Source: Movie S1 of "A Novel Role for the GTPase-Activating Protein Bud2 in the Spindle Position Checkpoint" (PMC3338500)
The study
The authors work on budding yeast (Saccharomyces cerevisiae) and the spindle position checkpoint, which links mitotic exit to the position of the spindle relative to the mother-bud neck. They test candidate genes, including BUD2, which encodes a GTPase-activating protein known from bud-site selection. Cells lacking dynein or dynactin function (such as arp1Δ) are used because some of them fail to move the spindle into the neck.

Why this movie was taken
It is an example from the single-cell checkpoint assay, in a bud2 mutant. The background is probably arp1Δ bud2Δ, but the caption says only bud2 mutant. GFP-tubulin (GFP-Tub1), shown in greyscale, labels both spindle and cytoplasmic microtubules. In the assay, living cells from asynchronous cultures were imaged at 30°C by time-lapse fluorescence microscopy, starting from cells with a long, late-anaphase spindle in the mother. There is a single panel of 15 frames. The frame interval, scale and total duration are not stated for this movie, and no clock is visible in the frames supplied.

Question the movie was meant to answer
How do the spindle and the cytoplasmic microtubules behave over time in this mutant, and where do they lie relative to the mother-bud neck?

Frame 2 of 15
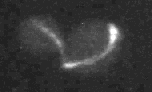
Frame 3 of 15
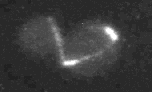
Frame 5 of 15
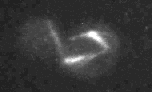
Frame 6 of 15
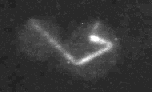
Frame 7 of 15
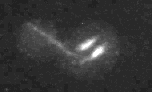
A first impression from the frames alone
The spindle closes like an off-centre hinge before its halves separate. Seen: the smooth bow of frame 1 becomes two fairly straight arms meeting at a sharp kink in frames 5-6. The kink lies about one third of the way along from the distal pole, close to the stretch that was dimmest in frames 3-5. The angle between the arms is acute and narrows slightly from frame 5 to 6; by frame 7 two unbridged bars lie parallel. Inference: an evenly stiff rod confined in a round cell should curve smoothly, so a sharp kink suggests a locally weak point with few microtubules, perhaps the edge of the interpolar overlap. Folding there could lead directly to separation by mechanical failure, in which case breakdown need not report mitotic exit. The notes mention the fold, but not its off-centre position, its progressive closure, or that this offers an alternative to checkpoint failure. Projection could alter the angle and arm lengths.

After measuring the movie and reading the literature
A folded yeast spindle kinks, then comes apart
In the one yeast cell filmed, the bowed division spindle looks like an off-centre V in a single clear frame and is two separate pieces in the next, but the bend is not at its faintest part and nothing tests whether bending broke it.

The evidence is one cell and one separation event. The tests that would decide cause (Cdc14, a midzone marker, depth, comparison cells) could not be run: the paper has only this movie.

In this bud2 mutant the anaphase spindle lies in the mother, with a cytoplasmic microtubule through the neck. The first reader saw it become an off-centre V before separating and suggested that a weak hinge broke it.

The V is real in projection, but it is secure in only one of the six frames before separation. In frame 6 two straight arms fit far better than a tilted circle (0.13 against 0.77 px). In the same pipeline all ten synthetic smooth arcs favoured the curve and both synthetic Vs favoured two arms. Frame 5 is equivocal, and frame 4 is a smooth curve. Tilted smooth arcs can also mimic an acute, off-centre hinge, so position and angle alone are not evidence. The bend in frame 6 is about one third from the distal pole. Frame 7 shows two nearly parallel bars without a strong bridge.

Progressive closing is weak. Most folding is complete by frame 4, at about 63°, and only 5-8° is added from frame 5 to 6. The bend is not at the faintest stretch either: the frame 5 minimum is near the middle, and frame 6 is continuous through the bend.

A snap at that bend would leave pieces of about 36 and 20 px, while the bars are 20 and 19 px, though tilt could contribute. In the source assay, spindle survival depends on checkpoint genotype, but the bending of surviving spindles is not shown. In another misposition system Cdc14 release usually precedes breakdown. I therefore favour ordinary disassembly of a bent, confined spindle after checkpoint failure, at about 60%.

Some results go against that. The neck microtubule is still present in frames 6-9, whereas the seven comparable cells in that other study lost contact before breakdown. No cytokinesis or new bud is evident afterwards. Spindles of cells impaired in mitotic exit can still come apart late. So mitotic exit is not proved here, and the V may be two halves still touching.

The source uses the movie only to show breakdown with a neck microtubule; its two figures, Figure S1 and the strain table contain no spindle shapes. Buckling followed by breakage is already described in fission yeast. What remains new is one budding-yeast example, without a mechanism. The challenge to the checkpoint assay is not supported.

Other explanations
1. Mechanical failure at a weak hinge without mitotic exit (about 12%). For: the V directly precedes separation, in 1 of 1 event; neck microtubule persists; buckling then breakage is a known failure mode in fission yeast. Against: no dim joint, piece lengths do not match a snap there, survival depends on checkpoint genotype. Untested: Cdc14 and Ase1.

2. Disassembly had already begun and the V in frame 6 is two half-spindles still touching at their tips (about 15%; may overlap with the best account). For: straight arms meeting at a point, falling projected length (73, 63, 55 px, frames 4-6), separation next. Against: unequal arms and continuous signal in frame 6. Cannot be separated without a midzone marker.

3. Smooth 3D curve seen obliquely (about 10%). For: accounts for frame 4, cannot be excluded in frame 5, and tilted synthetic arcs mimic an off-centre acute hinge. Against: frame 6 behaves like the synthetic V and unlike all 10 arcs. Non-circular 3D curves were not tested.

4. Noise, saturation or splicing (about 3%): added noise and waypoint jitter change the frame 5-6 angle by about 1°; saturation is at the poles; cell outlines look continuous by eye.

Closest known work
NEAREST: PMC4290452 (opened in passages). Fission-yeast anaphase B mechanics; says buckling followed by breakage is a common failure mode in several defects, citing earlier work. Same kind of event. What is left here: one budding-yeast example, in a misplaced spindle, with an off-centre V in one frame; no mechanism.
- PMC4887205 (opened in passages): budding-yeast mispositioned spindles breaking down in the mother, Cdc14 release usually first and neck contact lost first. Differs: this cell keeps its neck microtubule; the passages retrieved do not describe kinking.
- PMC3769316 (opened in passages): measures bent budding-yeast spindles and scores disassembly as breaking into two segments; no hinge analysis.
- PMC9018073 (opened in passages): fission-yeast collapse by loss of antiparallel overlap.
- PMC4957831 (opened in passages): breakage linked to premature ring constriction at the neck; not this geometry.

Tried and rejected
- A first tracing placed maximum curvature at 0.77-0.84 in frames 3-4; replaced by a two-line fit with 60 perturbations. Hinge positions in frames 1-4 mean little because those shapes are curved, so the apparent constant distance to the distal pole in frames 3-6 (19.5-23.1 px) is not used as evidence of a fixed hinge.
- The earlier claim that frame 5 is also V-shaped depended on an ellipse capped at 30 px; uncapped, it is equivocal.
- Contact of the kink with the cortex is not claimed: the mask failed in frames 5-7.
- Summed tubulin signal is not used as proof of polymer loss, because of saturation and uneven values.
- Ten searches found no paper on an off-centre kink before breakdown in budding yeast; they cover titles and abstracts of open papers only.

